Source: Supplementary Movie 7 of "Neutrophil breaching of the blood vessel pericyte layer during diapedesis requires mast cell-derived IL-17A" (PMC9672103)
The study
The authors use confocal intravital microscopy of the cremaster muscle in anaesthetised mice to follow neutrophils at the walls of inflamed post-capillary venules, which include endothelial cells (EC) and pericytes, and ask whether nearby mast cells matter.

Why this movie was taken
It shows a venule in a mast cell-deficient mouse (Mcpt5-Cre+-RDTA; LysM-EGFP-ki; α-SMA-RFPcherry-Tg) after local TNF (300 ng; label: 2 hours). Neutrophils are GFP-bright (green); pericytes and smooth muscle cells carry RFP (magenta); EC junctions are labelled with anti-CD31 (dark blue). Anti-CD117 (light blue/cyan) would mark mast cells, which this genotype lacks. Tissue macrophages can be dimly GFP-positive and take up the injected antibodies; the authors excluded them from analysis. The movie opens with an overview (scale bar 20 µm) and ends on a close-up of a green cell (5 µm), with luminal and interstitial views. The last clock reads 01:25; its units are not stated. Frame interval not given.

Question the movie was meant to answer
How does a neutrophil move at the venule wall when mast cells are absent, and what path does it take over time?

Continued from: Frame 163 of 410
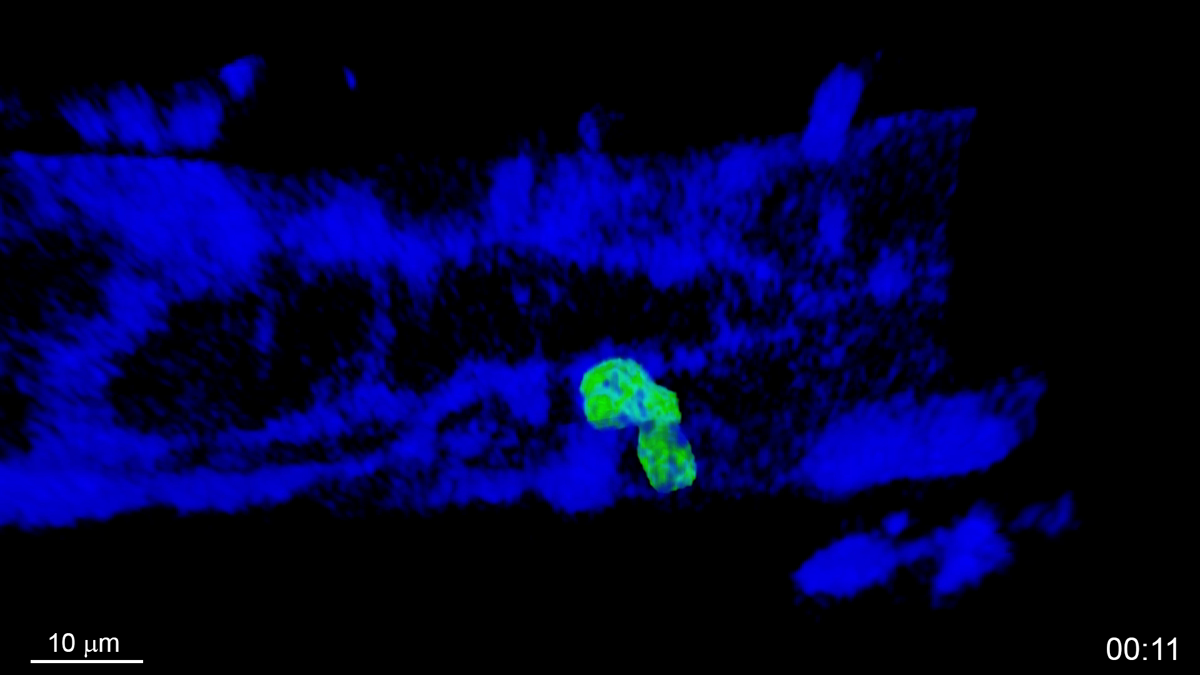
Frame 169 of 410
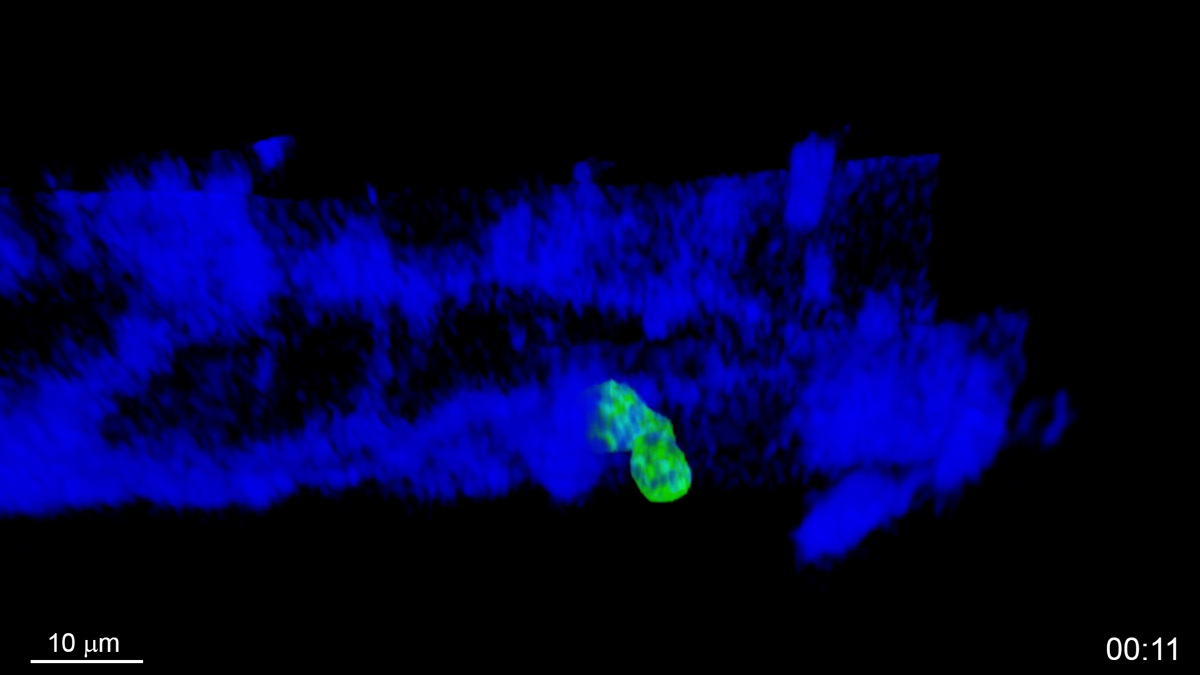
The neutrophil has not moved: the clock stays at 00:11 while the view turns around the venule, so its changing outline is not retraction and the thickening wall is not new CD31 or dilation. The turn instead shows how the cell sits in the wall. Early in the turn, CD31 lies over about nine-tenths of its rounded rear, which sinks into the junctional signal, while the front lobe stays crisper and begins to clear. A narrow waist remains between them.

The two halves therefore probably lie at different depths, with the waist held near the endothelial layer. This strengthens the case for a cell caught mid-crossing over one crawling along a single surface. No clear CD31-bordered pore encircles the waist, however. If the earlier view was from the lumen, the front is the part that has come through, but the turn is not yet far enough to show it from the other side.

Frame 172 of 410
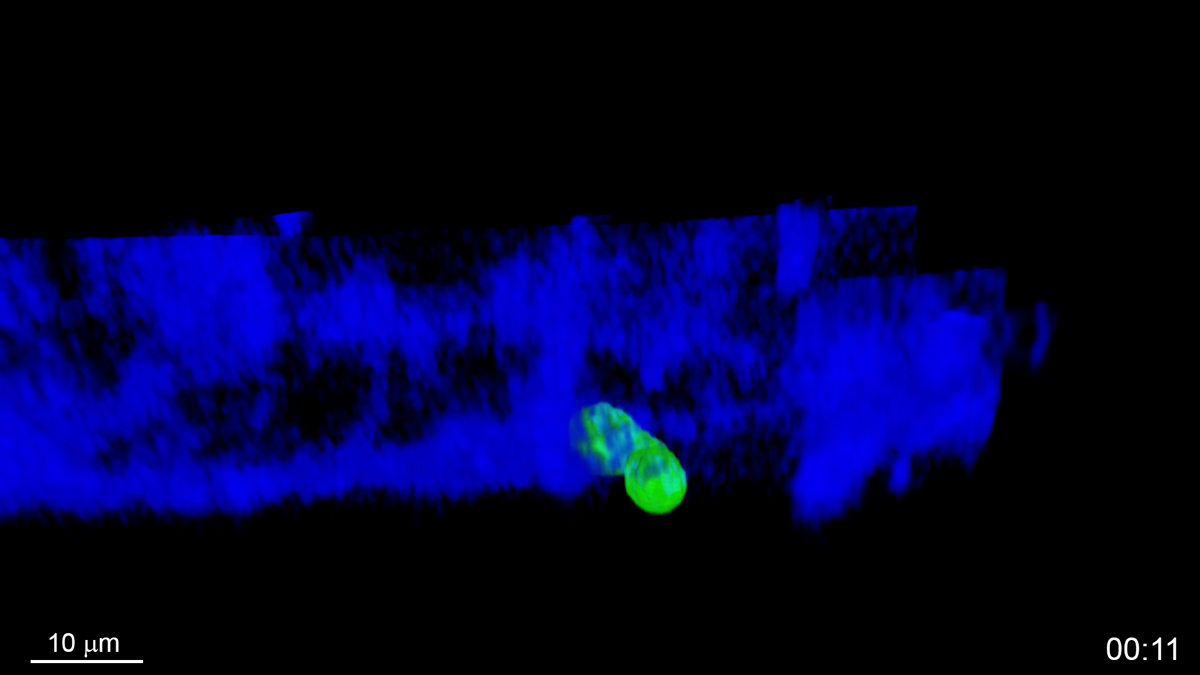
The neutrophil has still not moved. The clock remains at 00:11 as the view keeps turning, so the flatter-looking venule and its shifting CD31 strands reflect perspective, not endothelial contraction or junction remodelling.

The new angle supports a cell divided between two depths. The front lobe is now a clean, round, GFP-bright body overlapping the waist, while CD31 signal still mottles most of the rear. The front also reaches slightly past the faint wall edge beside it, as expected if it has emerged on one side of the endothelium while the rear remains at or behind it. The venule is seen almost edge-on here, with the face that was turned away now coming into view, and it is on that face that the front is clearing. This makes the interstitial side the likelier one, although the wall signal is patchy.

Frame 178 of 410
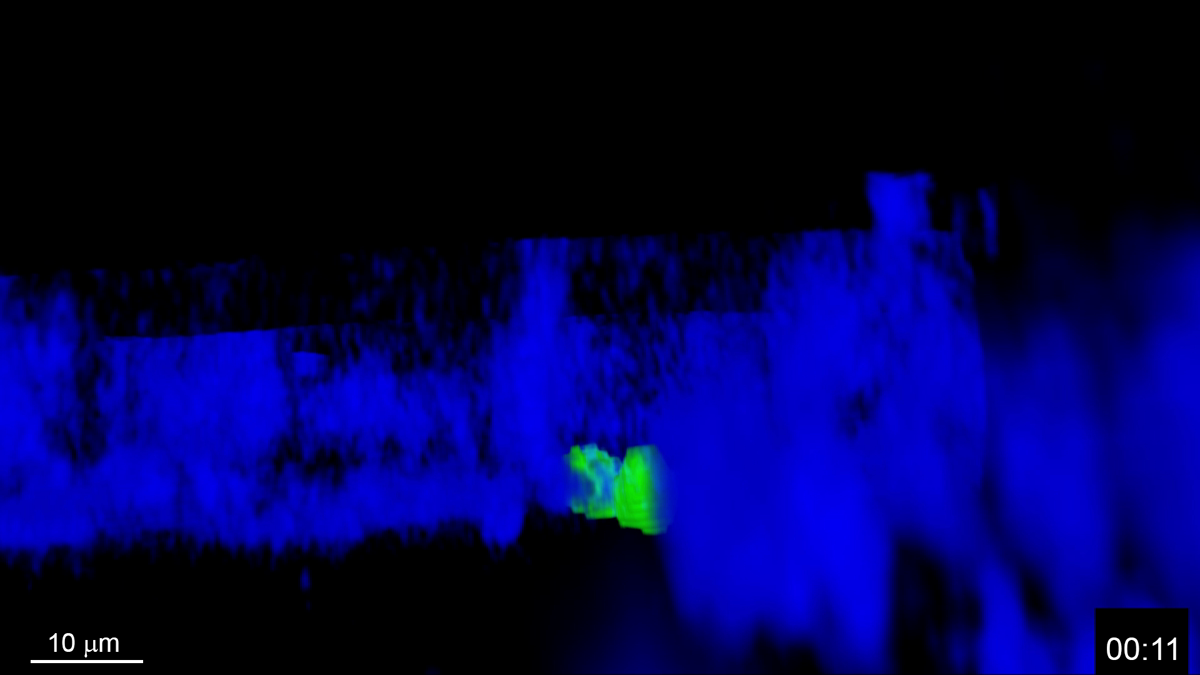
The neutrophil and endothelium show no biological change. The clock is still at 00:11, so the cell's front lobe has neither retracted nor slipped back through the wall. Its outer edge disappears only because a blurred, antibody-labelled mass swings between it and the viewer. This is probably the extravascular material that lay beyond the venule's edge earlier, possibly antibody taken up by a macrophage, and not junction, venule wall or endothelium closing over the neutrophil. Having it in the foreground means the view is moving round to the tissue side.

The turn still shows a two-part cell: a CD31-mottled rear and a smoother, GFP-bright front meeting at a shallow notch. The waist looks shorter because the halves are now seen more nearly in line, so it has not necessarily relaxed. The tint is thinning on both halves as the view turns, but remains heavier on the rear, as expected if the rear is the part still nearest the junction. A crossing caught midway remains likely.

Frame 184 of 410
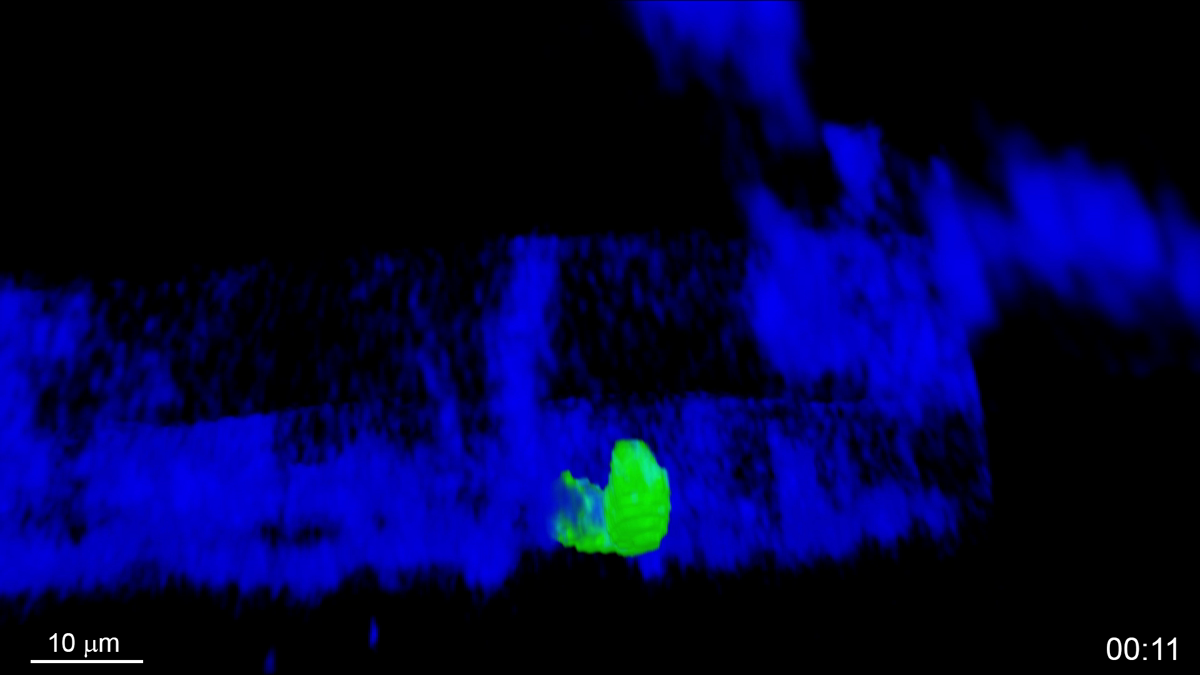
The neutrophil remains held at 00:11, so its fuller front lobe is not new growth. The blurred mass has swung clear and exposed the front's whole outline. It runs off as fragments outside the venule, confirming that it was extravascular material and not endothelium covering the cell.

The uncovered cell is bent and distinctly two-part. Its smooth, GFP-bright front stands against the wall with little CD31 across it, while the smaller-looking rear is mottled over about half its face and its far end fades into the endothelial signal. They meet across a notch that is open on one side and joined on the other. The return of this notch as the view turns supports a real constriction, as expected if a junctional pore is squeezing the cell.

The view has now passed edge-on: order along the vessel is kept while its two edges exchange places, so the wall is being seen from the opposite, tissue side. A front that was overlaid with CD31 from the first side and is clear from this one lies on the tissue side of the endothelium. This is the best evidence so far that the cell is crossing outward.

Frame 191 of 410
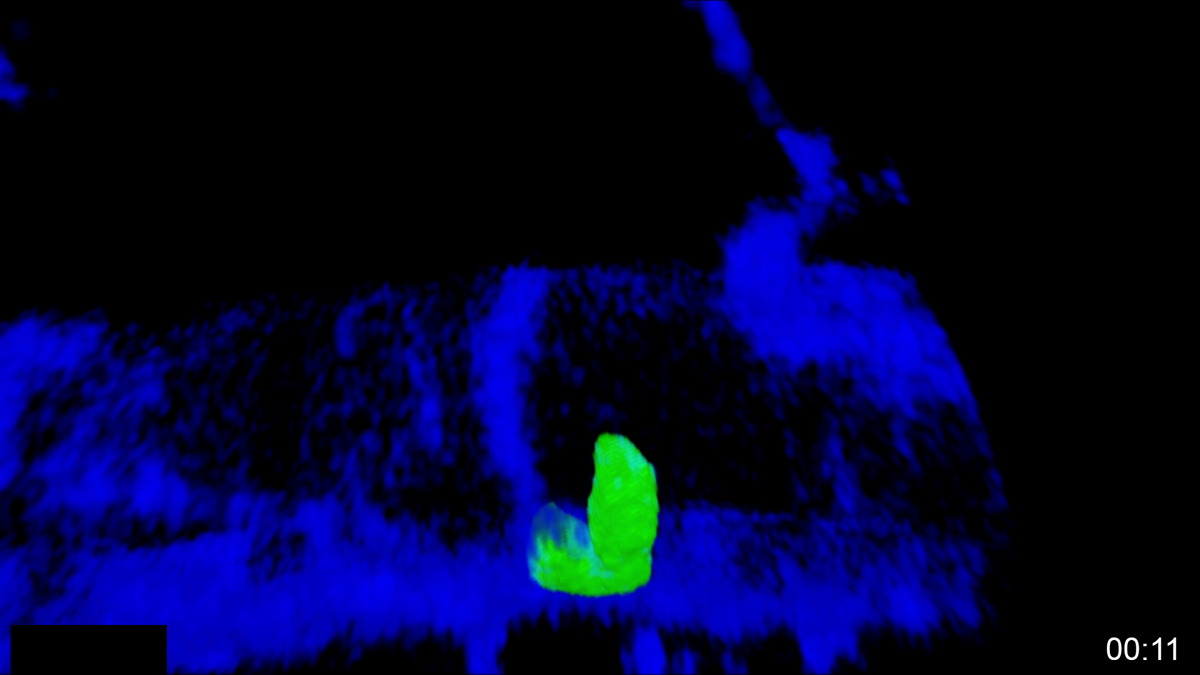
The neutrophil is still held at 00:11, so the front lobe's taller outline is not fresh extension. The turning view shows the lobe less end-on, and the loose antibody-labelled pieces leaving the scene lie outside the venule, so the endothelium is not breaking up.

This angle makes the cell's posture clearer. It is bent into a lopsided U, with a long, smooth GFP-bright front and a shorter rear joined to it at the base. The rear's free end fades into CD31 signal near the foot of a junction strand, while the front stands clean against a CD31-poor stretch of endothelium. From the tissue side, then, the front is fully exposed and only the rear's end is still at or behind the junction, as expected late in an outward crossing.

The bridge is a few micrometres thick, which would suit a neutrophil squeezed through a junctional opening, but a cell simply folded around a junction could look similar, and no pore rim is visible.

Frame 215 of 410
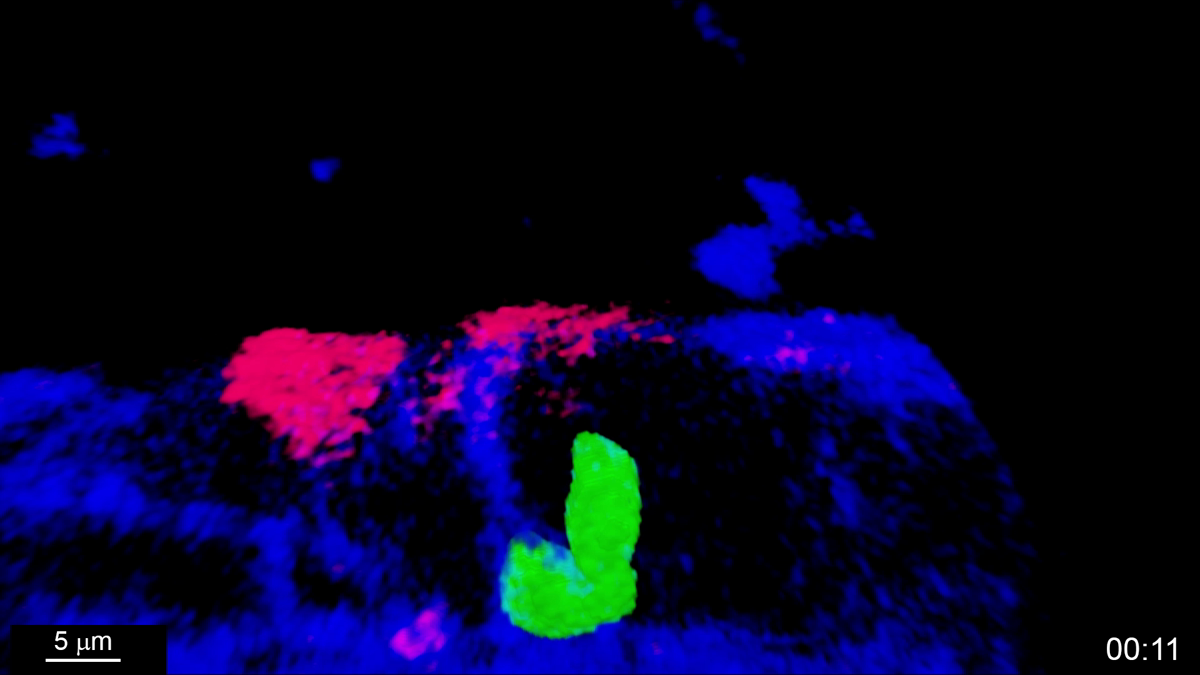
The neutrophil is still held at 00:11. The pericytes are only being restored to the display, so the spreading RFP patches are not pericytes growing or migrating in. They bring back the next barrier: a cell that clears the endothelium must still find a way past this layer.

Pericyte signal lies on the venule wall beyond the tip of the front lobe, over the upper part of the junction strand and in a larger patch to one side. None visibly covers the neutrophil. The bare wall around it could include a pericyte gap, but the brightest label appears first and the signal is still filling in, so gap size cannot be judged yet.

As the turn finishes, the neutrophil keeps its bent, two-part shape. Seen from the tissue side, the front is almost free of CD31 overlay and so is roughly two-thirds of the rear, with the tint gathered at the rear's free end beside the junction. Most of the body has therefore probably already come through the endothelium, leaving only that end to follow.

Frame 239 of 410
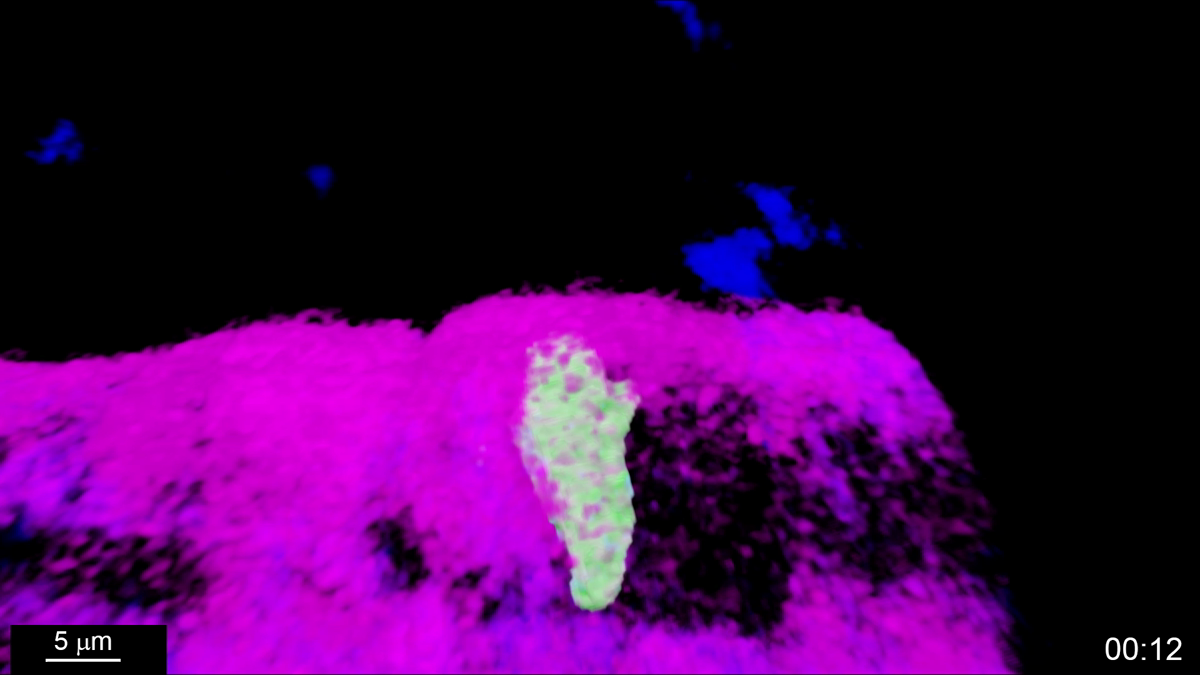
The neutrophil has probably finished pulling its body through the endothelial junction and begun crawling along the wall. The front moves first: it stretches about 6 µm toward the dense pericyte band while the rear is still hooked beside the junction, making the cell about 18 µm long. Only then, at 00:12, does the hook come free, leaving a single tapered body with a broad, ragged front and a narrow tail. This is classic neutrophil polarity, with actin probably spreading the front while myosin draws in the rear, and a rear that lags and then releases is what a junctional pore gripping the last part of the cell would produce.

The pericytes have not spread: their RFP filled in while the clock was held, and much of the pale tint on the neutrophil came with it. As the front reaches the dense band, however, RFP mottling over the cell increases. Seen from the tissue side, this fits a cell sliding in beneath pericytes. A weakly labelled patch beside it may be a pericyte gap, but the neutrophil's front extends past it.

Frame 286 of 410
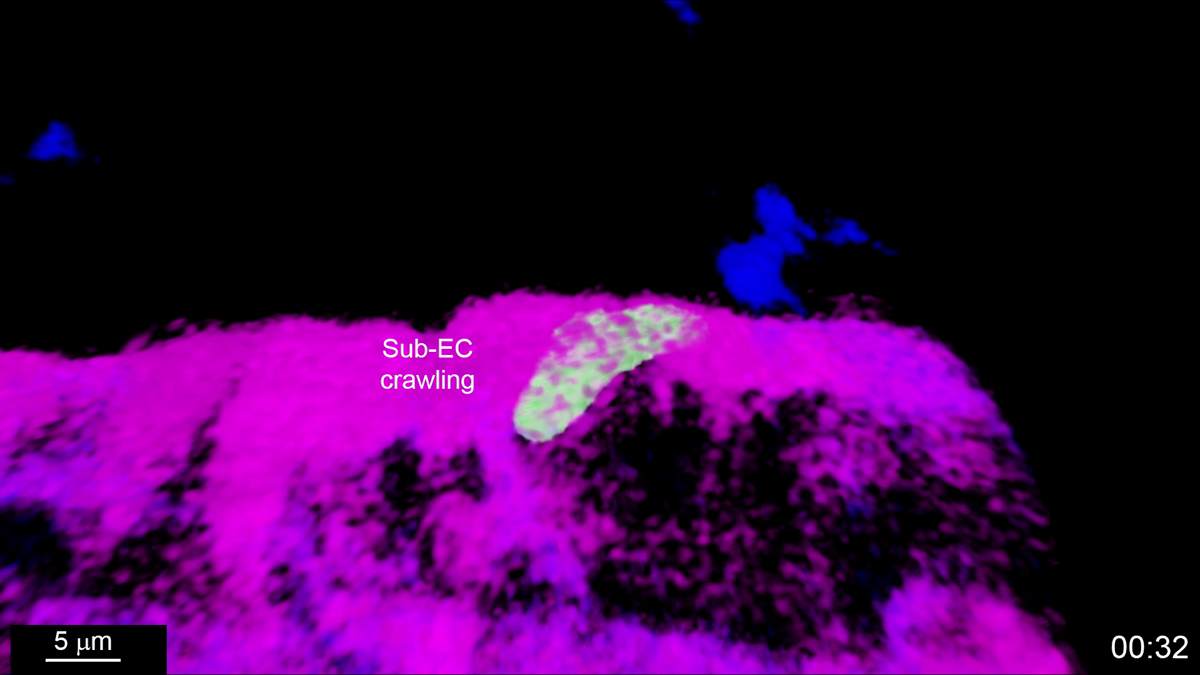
The neutrophil is now crawling in place more than travelling, apparently probing the pericyte layer. By 00:15 it has finished pulling in its tail, its rear moving up about 8 µm while the front gains only about 3 µm. From 00:17 the plump rear stays beside the weakly labelled patch, while a thin, mottled arm bends sideways over the dense pericyte band and makes little headway. The arm lengthens and shortens, is pulled in at 00:29 and pushes out again by 00:31. By 00:32 the body has stretched into a curved band about 14 µm long, its tip roughly 3 µm farther along.

The authors label this sub-EC crawling, which fits the view from the tissue side: RFP mottling over the cell rises to nearly half of its outline where the arm meets the dense band, as if it were threading beneath pericytes. In other work, such cells use LFA-1 and Mac-1 to follow ICAM-1-bearing pericyte processes until they find a gap, and the first cell at a gap may insert a protrusion several times before it goes through (PMC6530229). This one skirts the patch without passing through it. The patch's RFP texture flickers, so it shows neither a proven gap nor one opening. The cell has not left the wall or turned back.

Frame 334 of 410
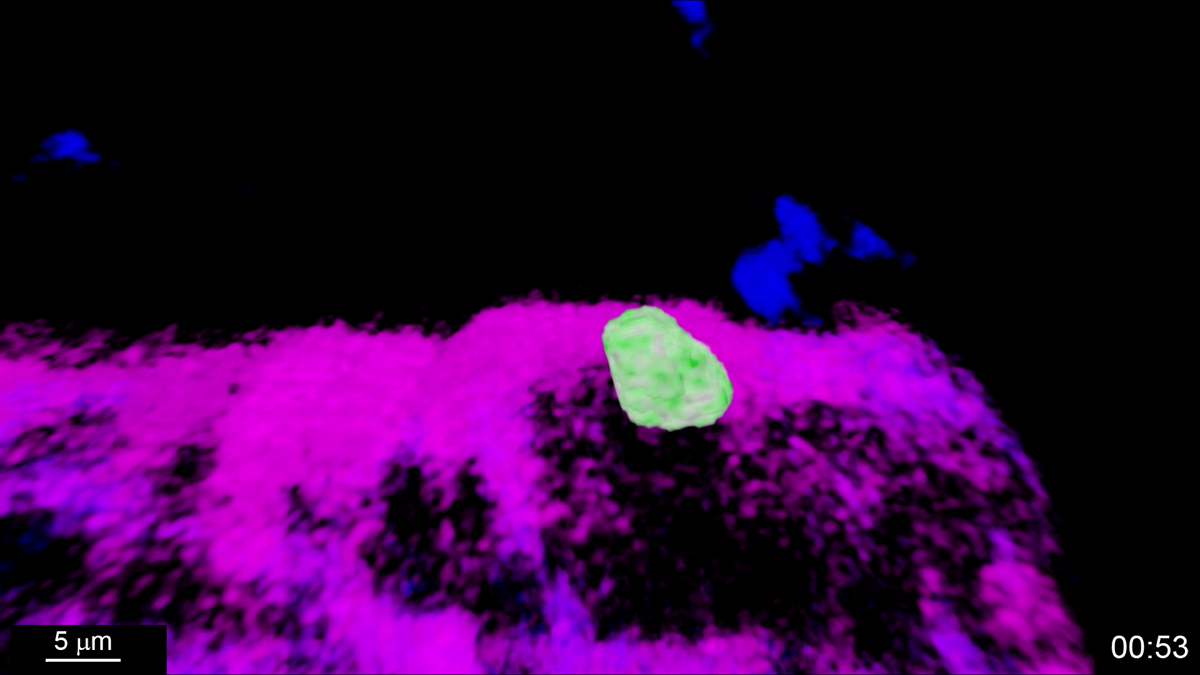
The neutrophil now reshapes sharply at the edge of the pericyte band, most likely testing a way through it. From 00:34 to 00:36 its front swells into a smooth GFP-bright lobe, but this shrinks to a small nub by 00:39, and the rest of the cell shows only as dim, mottled remnants under the dense band; less than half of its earlier outline is visible at 00:40. At 00:42 a smooth lobe pushes out again where the band meets the weakly labelled patch, and by 00:44 almost the whole cell has gathered there. It then stays compact, about 8 µm across, and shifts only slightly through 00:53. The "Sub-EC crawling" label goes after 00:49.

A body that goes thin under pericytes, then bulges and gathers at their edge, would fit squeezing outward between them. Seen from the tissue side, the loss of RFP mottling agrees with a move outward and argues against a return to the lumen. But a rounded neutrophil is also thicker, and its GFP alone could outshine the pericyte label without any change of layer. The cell does not rise clear of the pericyte outline, and the authors do not label a pericyte crossing, so a completed exit is not shown. The failed first lobe fits the hesitant probing described in other work.

